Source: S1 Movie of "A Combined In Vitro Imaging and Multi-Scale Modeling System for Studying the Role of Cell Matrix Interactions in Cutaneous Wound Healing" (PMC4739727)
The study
The authors place clusters of human dermal fibroblasts (explants) on fibrin gels, a simplified stand-in for a wound clot, and compare gels with different edge constraints, in experiments and in a computer model.

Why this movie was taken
It is the time-lapse of the Free gel, whose sides were cut away from the mold while its bottom stayed attached to the glass; a separate movie shows a Fixed gel. Three explants (about 6,000 TERT-immortalized cells each) sit in a triangle, about 2 mm between centers. Each frame is a 6x6 mosaic of 10x DIC images, taken every 15 min over 24 h. Microspheres (4 µm) are embedded in the gel. Red circles in the first frame appear to mark the tracked ones; later, colored arrows give direction and magnitude of their cumulative displacement (color bar 0-200, unit not printed, probably µm). The far right column was out of focus and not tracked. The focal plane was readjusted periodically. No clock or scale bar.

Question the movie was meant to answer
How do the explants and the surrounding gel change over 24 h when the gel's sides are free, and does this differ between regions?

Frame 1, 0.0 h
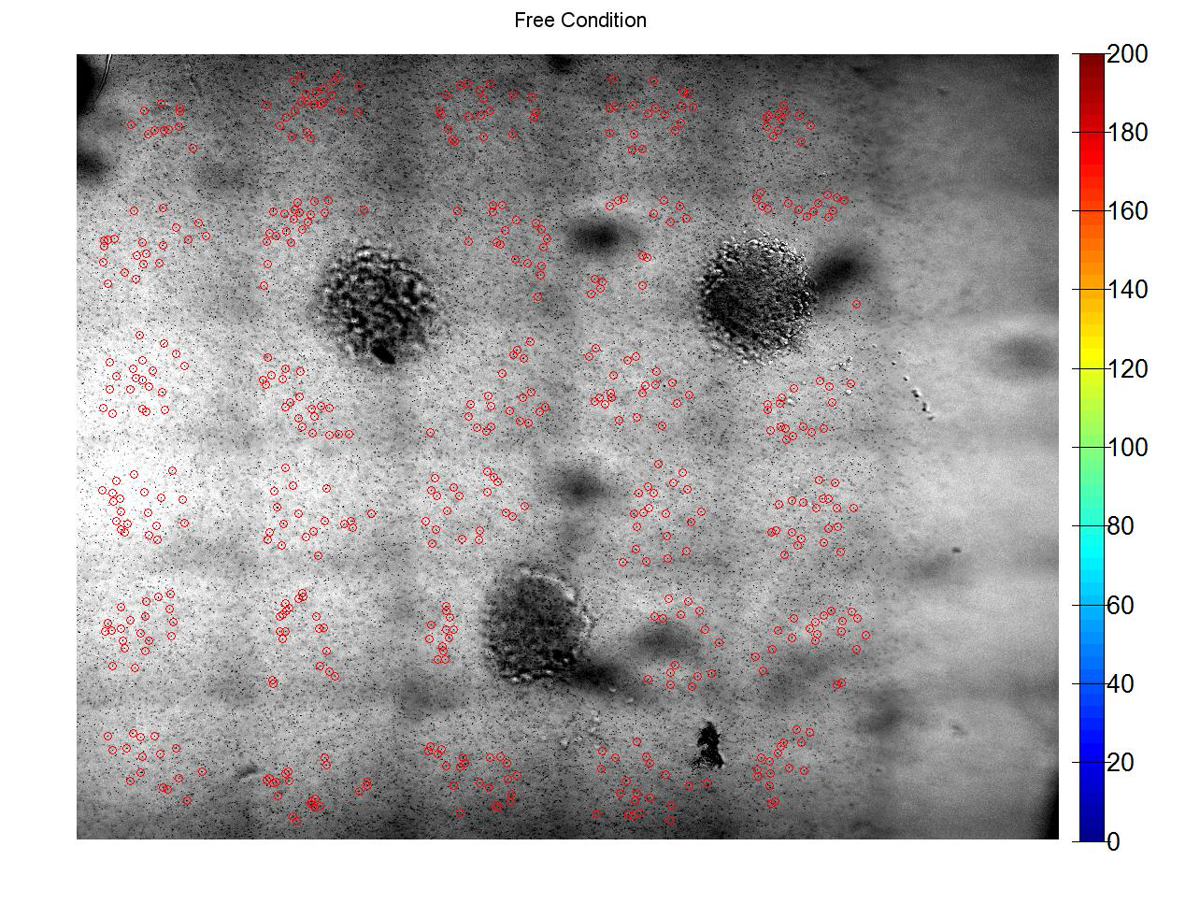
Three clusters of human dermal fibroblasts sit on a fibrin gel, a simplified wound clot, and so far they have barely engaged it. Each cluster is still compact and roughly round with a cobbled surface of rounded cells, and at this magnification no spindle-shaped cells extend onto the surrounding fibrin. The gel between them also looks unremodeled: its embedded microspheres are scattered fairly evenly, with no dense tracts linking the clusters. This is the reference state, so any tension already in the gel cannot be read from it.

In other work, fibroblasts bind fibrin through integrins such as αvβ3, extend protrusions and pull with actomyosin. Fibrin fibers transmit that pull well beyond the cell, becoming aligned and compacted, and aligned fibers in turn guide migration and further traction. Neighboring clusters can thus interact mechanically, as cells may when they populate and contract a wound clot.

The beads report how far the gel is drawn in. With its sides cut free, the gel should resist less near its edges, while attachment to the glass still restrains its base. The test is whether fibrin between the clusters, pulled from several sides, behaves differently from fibrin outside the triangle, which can probably be drawn inward more freely.

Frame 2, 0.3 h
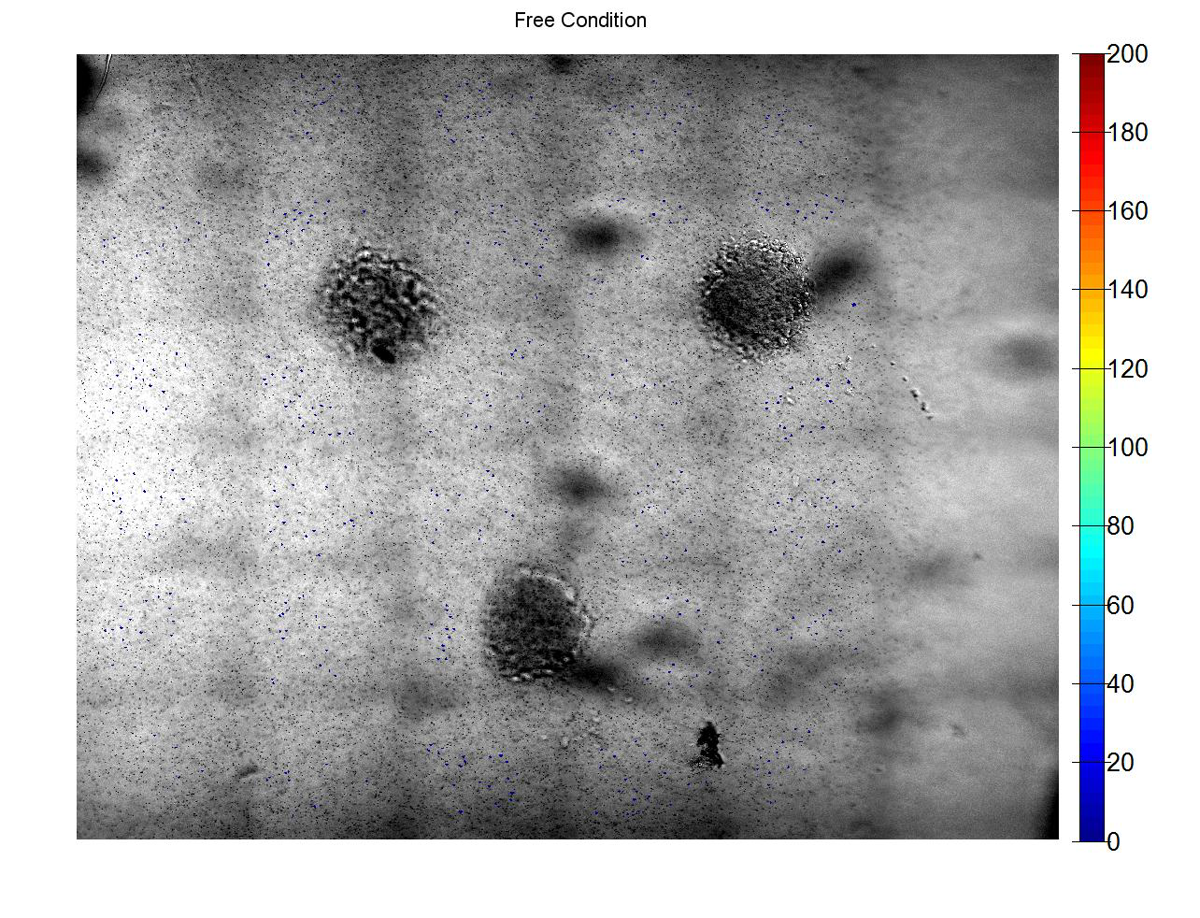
The fibroblasts have not yet begun to pull measurably on the fibrin. Fifteen minutes on, all three explants keep their size, round outline and cobbled surface, with no protrusions visible on the gel. Bead displacements are at the very bottom of the scale everywhere, with no convincing convergence on any explant and no difference between fibrin inside and outside the triangle.

The quiet is informative: the freshly freed gel is not visibly recoiling or drifting over this interval, so large displacements later would be easier to attribute to the cells. Any relaxation completed before imaging began would be missed.

The cells are probably still forming integrin adhesions and reorganizing actin at the explant edge. In other work, fibroblasts leaving an aggregate usually need an hour or more to spread and build traction. Weak pulling below the tracking resolution cannot be excluded.

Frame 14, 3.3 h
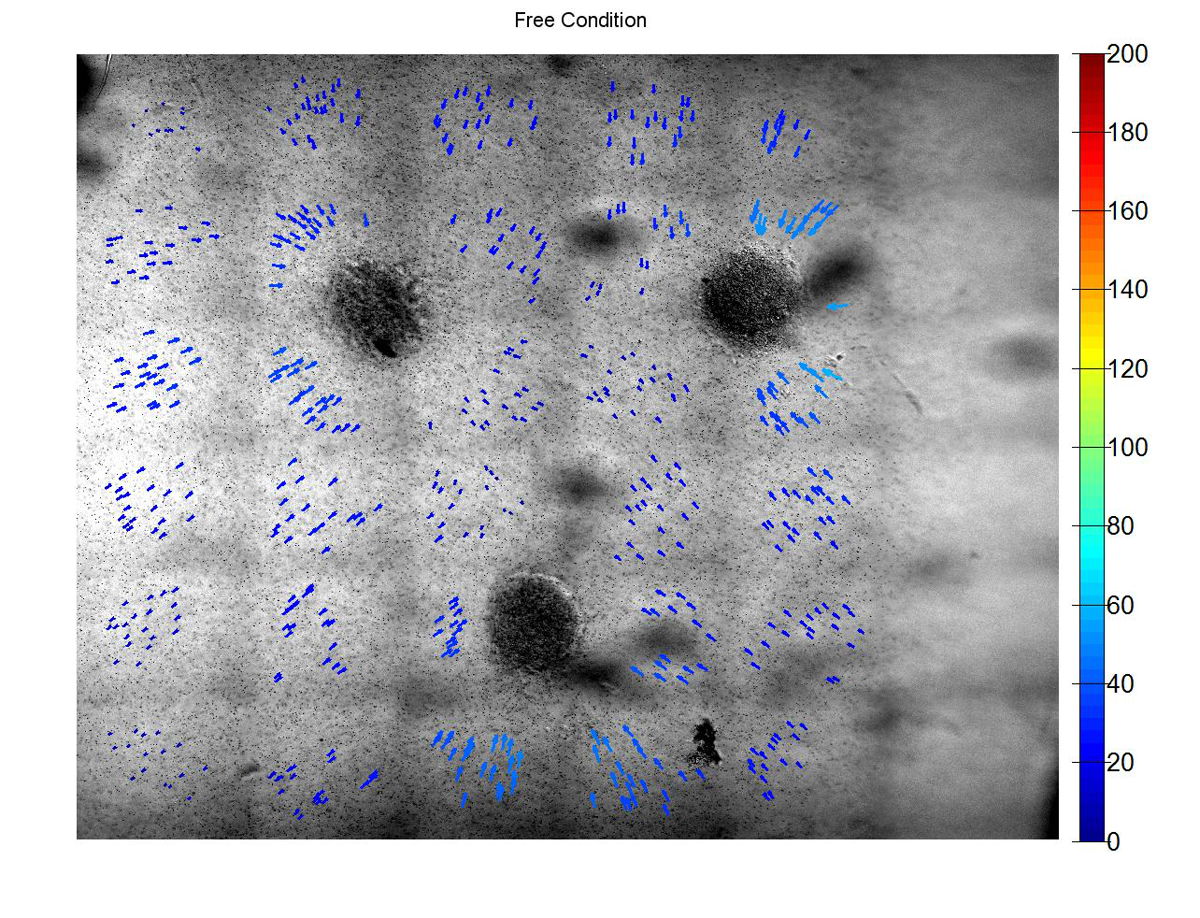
The fibroblasts are now pulling fibrin toward the explants, before any cells can be seen spreading onto it. Inward bead motion is clear by 1.3 h and builds fairly steadily. It is greatest just outside the triangle: about 50-60 on the scale beside the upper-right explant's outer flank and about 40-50 below the lowest one. Beads inside the triangle mostly stay below about 20, probably because opposing pulls partly cancel there, while outer fibrin is drawn one way.

All three explants also shrink, darken and lose their cobbled outline; the upper-left one smooths last, though refocusing may exaggerate that. This probably reflects actomyosin contraction and tightening cell-cell contacts, so a compacting explant could drag fibrin bound at its rim through integrins, with short protrusions too fine to resolve here.

Simple recoil of the cut gel fits poorly: motion peaks near the explants and is weakest in the far-left corners. Global shrinkage could still contribute.

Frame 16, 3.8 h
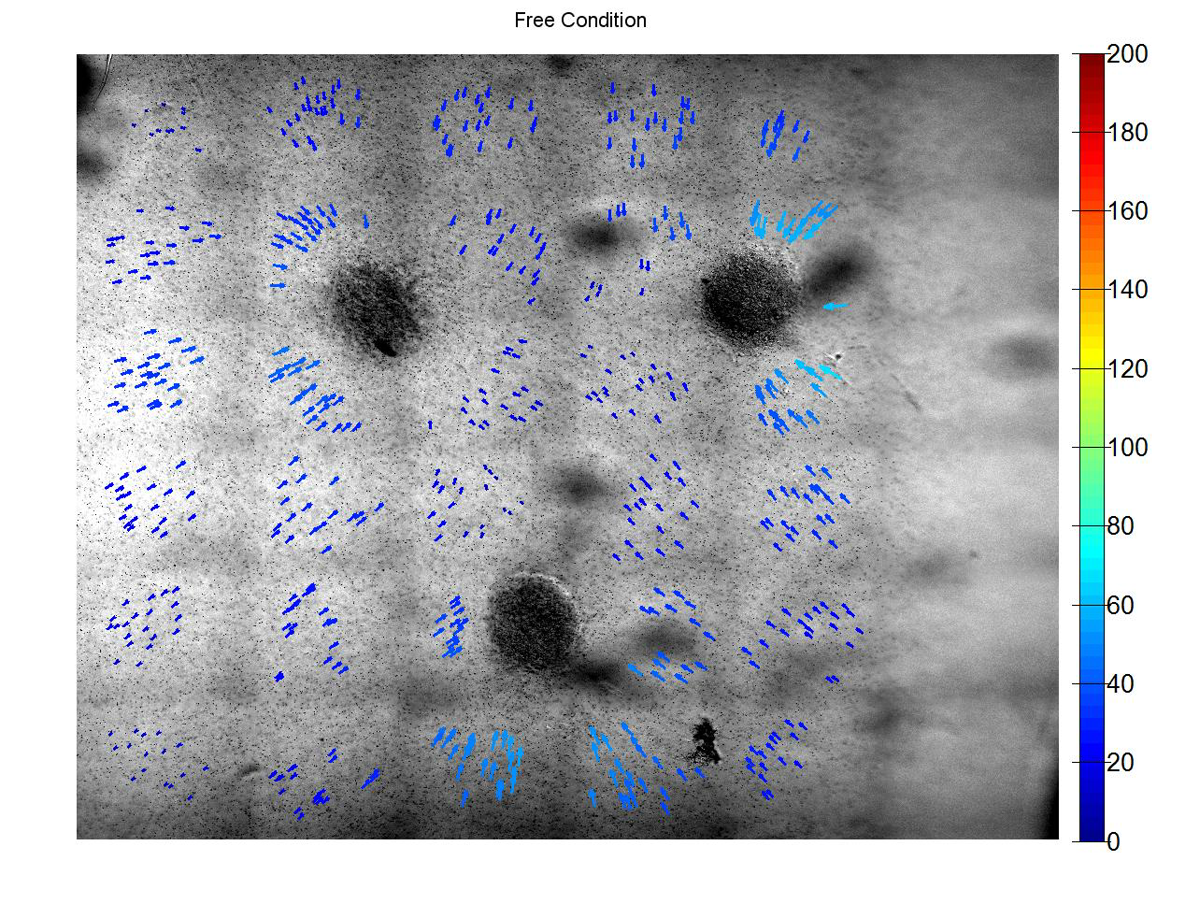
The fibroblasts keep drawing in fibrin in the same pattern, so this is continued pulling rather than a new phase. Over half an hour, the largest bead displacements rise from about 50-60 to 60-70 on the scale beside the upper-right explant's outer flank, and to about 50 below the lowest explant. Most beads inside the triangle still read below about 20. The added motion keeps the same inward directions, with no visible recoil, as expected if actomyosin tension is sustained and the fibrin yields or slides progressively. Elastic stretch under rising force would look the same here.

The explants barely change in size over this interval, so their compaction may no longer account for all the added gel motion. Cells at the rim are probably pulling fibrin in through short protrusions. A faint speckled fringe borders the upper-left and lowest explants, but it could be early protrusions or gathered beads, and no spindle-shaped cells are resolvable on the gel.

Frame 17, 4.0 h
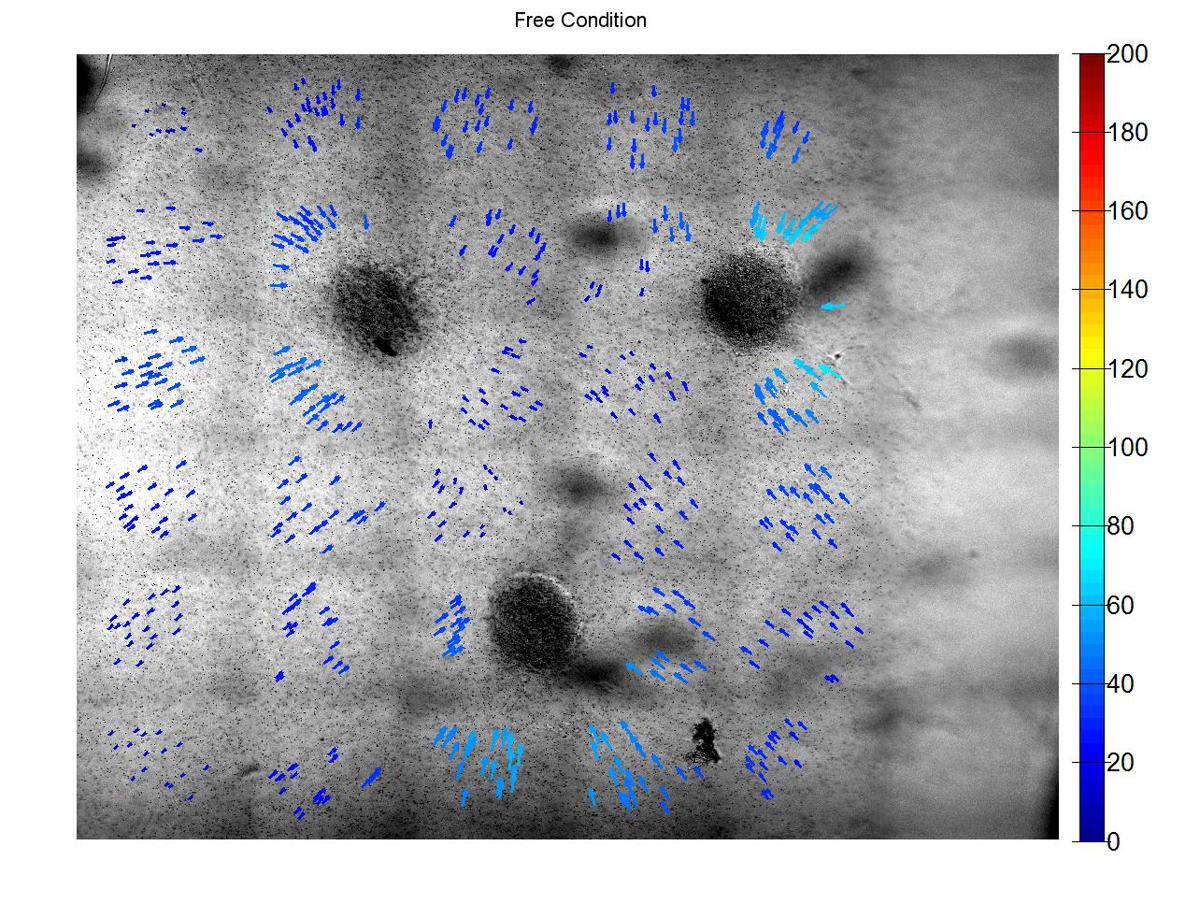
The fibroblasts keep hauling fibrin inward at about the same pace, roughly 15 units per hour near the strongest explants, with no new behavior. Beads on the upper-right explant's outer flank gain only a few units, to roughly 60-70 on the scale, and those below the lowest explant edge just past 50. Directions are unchanged, and fibrin inside the triangle still moves little. No explant visibly compacts further, and no spindle-shaped cells are resolvable on the gel.

The decline with distance is informative: above the upper-right explant, nearby beads have moved about 60, against about 37 for those farther out. The fibrin between them is therefore being stretched toward the explant, which fits a local cellular pull better than uniform gel shrinkage, where motion should grow toward the free edges. Attachment to the glass probably steepens this decay by holding the gel's base. In other work, such stretching aligns fibrin fibers near the cell (PMC2711623), but fiber alignment cannot be resolved here.

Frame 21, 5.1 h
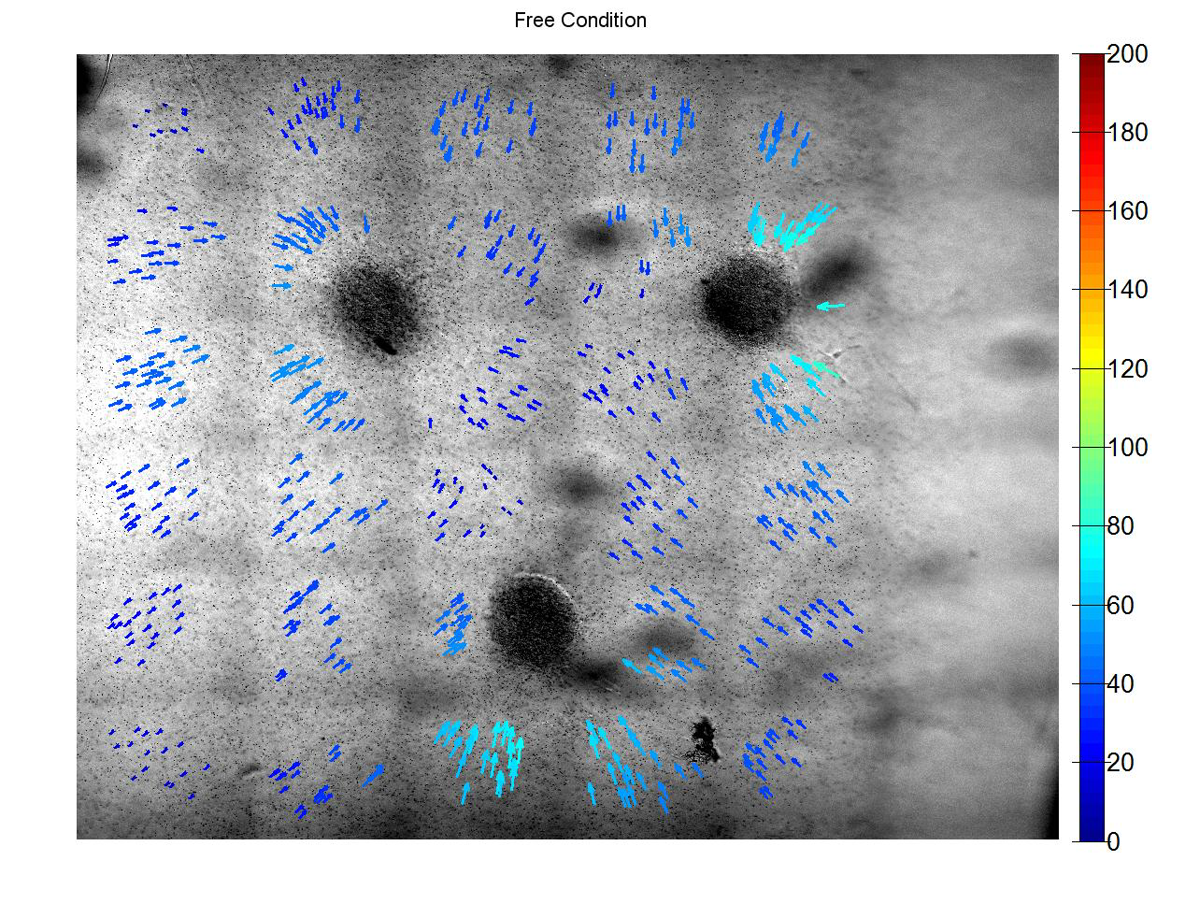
The fibroblasts are still ratcheting fibrin inward, but the upper pair is slowing while the lowest explant catches up. Over the hour, beads on the lowest explant's outer side gain about 13 units, to roughly 65-75 on the scale, close to its earlier pace. Those flanking the upper-right explant gain about 10, to 70-80, down from some 15 per hour, and those beside the upper-left one reach only about 40-53. Differences in how firmly each rim grips fibrin, how stiff stretched fibrin has become, or how close it lies to a cut edge could explain the unequal motion.

The lowest explant's own shortening probably carries much of this: its lower rim has withdrawn roughly 80 µm since the start, about as far as the beads below it have moved if the scale is in micrometers. Fibrin bound to that rim would then be towed by the compacting cell mass.

Bead directions suggest that the explants' forces add up. Fibrin just left of the lowest explant moves mostly upward into the triangle rather than straight toward that explant. Inside, most beads remain below about 30, consistent with partly cancelling pulls. The upper-left explant's speckled fringe persists, but spreading cells still cannot be distinguished from gathered beads.

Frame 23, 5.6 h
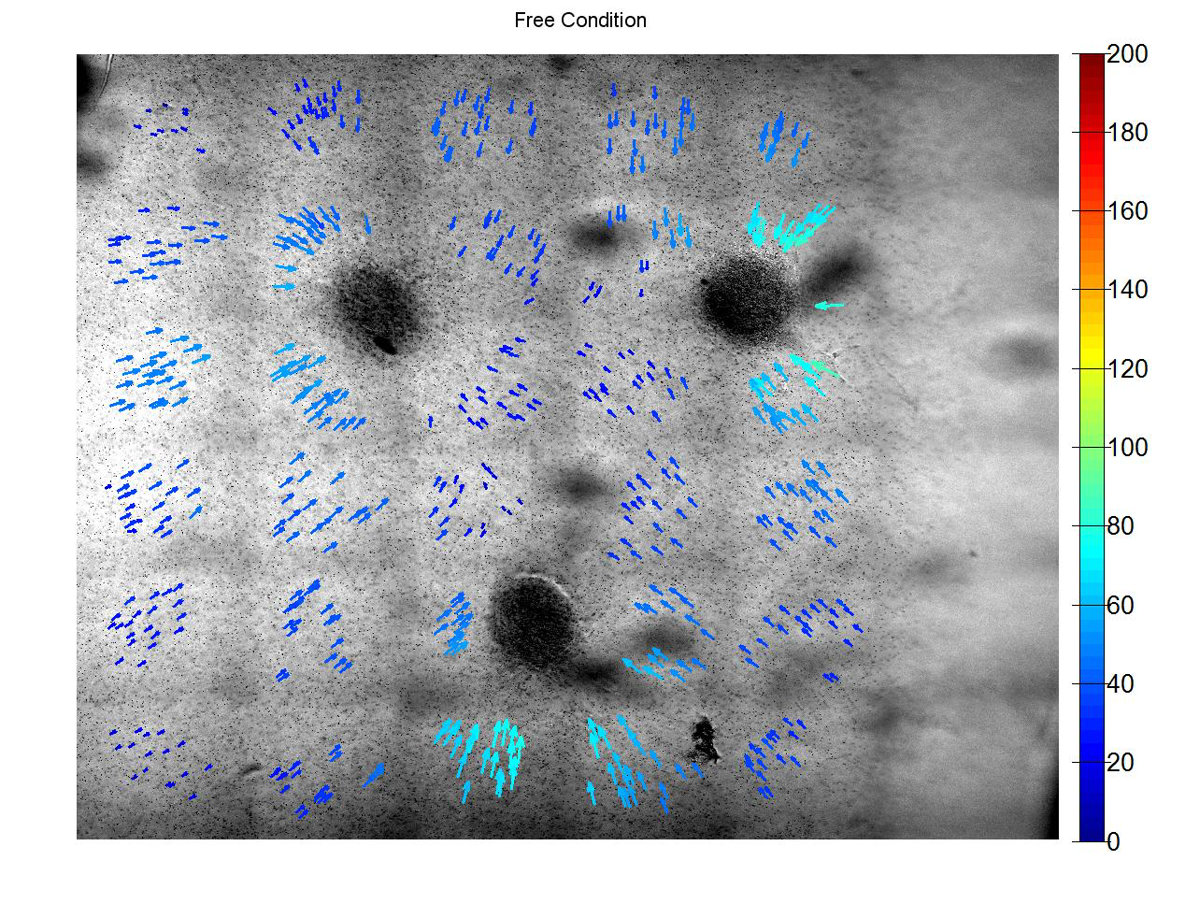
The fibroblasts keep drawing fibrin inward, but clearly more slowly than in the first hours. Beads beside the upper-right explant edge up to about 75-83 on the scale and those below the lowest one to about 68-78, gaining some 6-8 units per hour, roughly half the pace at 4 h. Those on the upper-left explant's outer flank gain only a few units, to about 46-57. Directions do not change, and nothing recoils. Stiffening of the stretched fibrin could cause this: on fibrin, other work finds that cell-applied strain stiffens the gel and limits further displacement (PMC2711623). Exhaustion of the explants' early compaction could contribute.

On the upper-left explant's outer side, displacement falls little with distance: below its midline, far-left beads reach about 43-53, nearly matching beads close to the rim. Fibrin there is mostly being carried along rather than stretched, unlike the steeper decline above the upper-right explant. A nearby free edge or weaker hold from the glass could explain this. Far-left beads above the midline move less, probably because they lie farther from the explants' combined pull.

This explant's fringe looks faintly radial, but protruding cells still cannot be separated from gathered beads.

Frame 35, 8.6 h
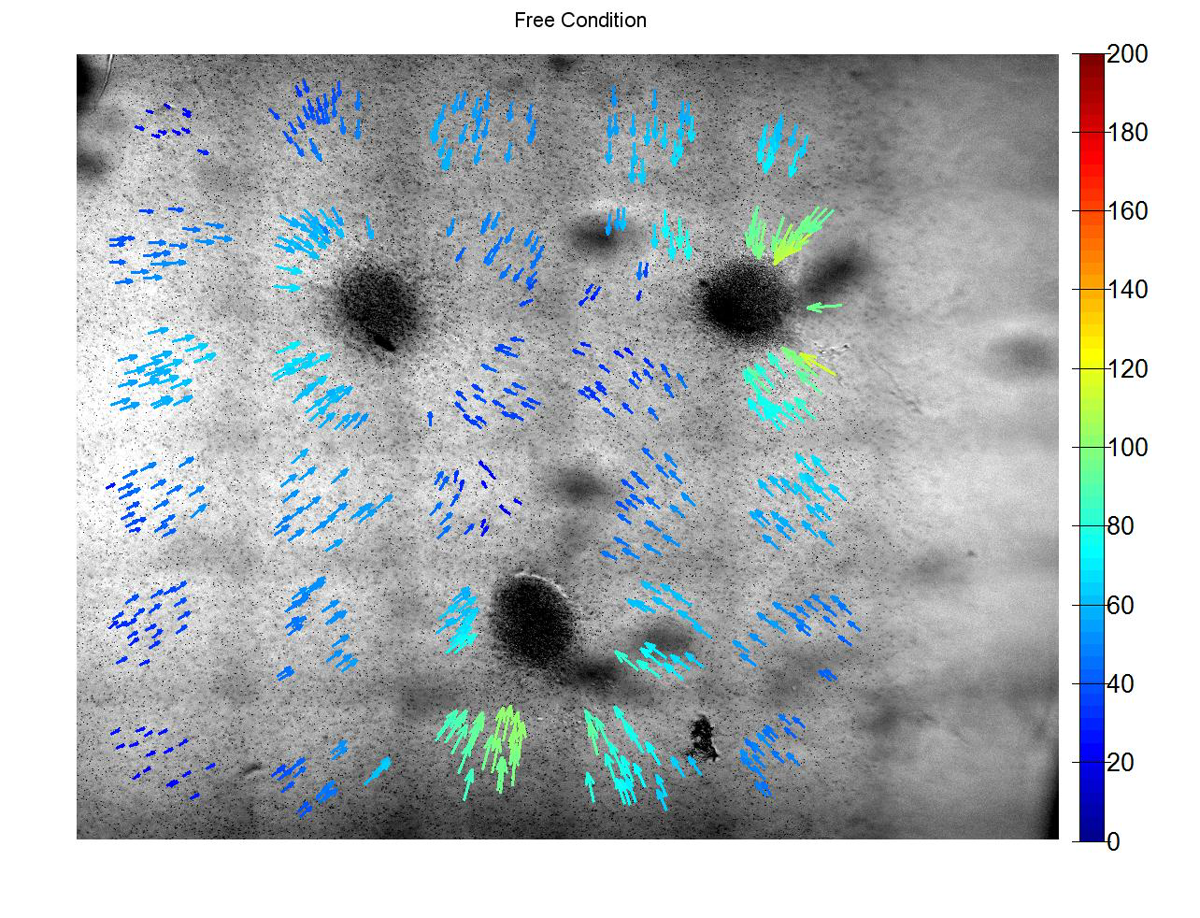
The fibroblasts keep reeling in fibrin at the reduced pace. Beads beside the upper-right explant's outer flank reach about 90-112 on the scale and those below the lowest one about 77-102, gaining roughly 8-9 units per hour. Those beside the upper-left explant reach only about 55-70. The pull also reaches farther: distant beads above the upper-right explant now read about 60-75, so fibrin there is both stretching more and being carried along.

Two explants are still changing shape. The lowest one's lower rim has withdrawn by about another 15-20 µm, nearly matching the roughly 23-unit gain of the beads below it, so that fibrin is largely following the retreating rim. The upper-right explant is narrowing from above and below. The upper-left one has nearly stopped shrinking, which fits its weaker haul.

Fibrin flanking the triangle also moves into it, slowing from about 50 to 30-40 near the center, so the intervening fibrin is being compressed even where net motion is small. Fine, roughly radial streaks now mark the gel beyond the upper-right explant's lower outer flank. One follows a row of particles that has lain there since the start; others could be aligned or wrinkled fibrin. Spindle-shaped cells remain unresolved.

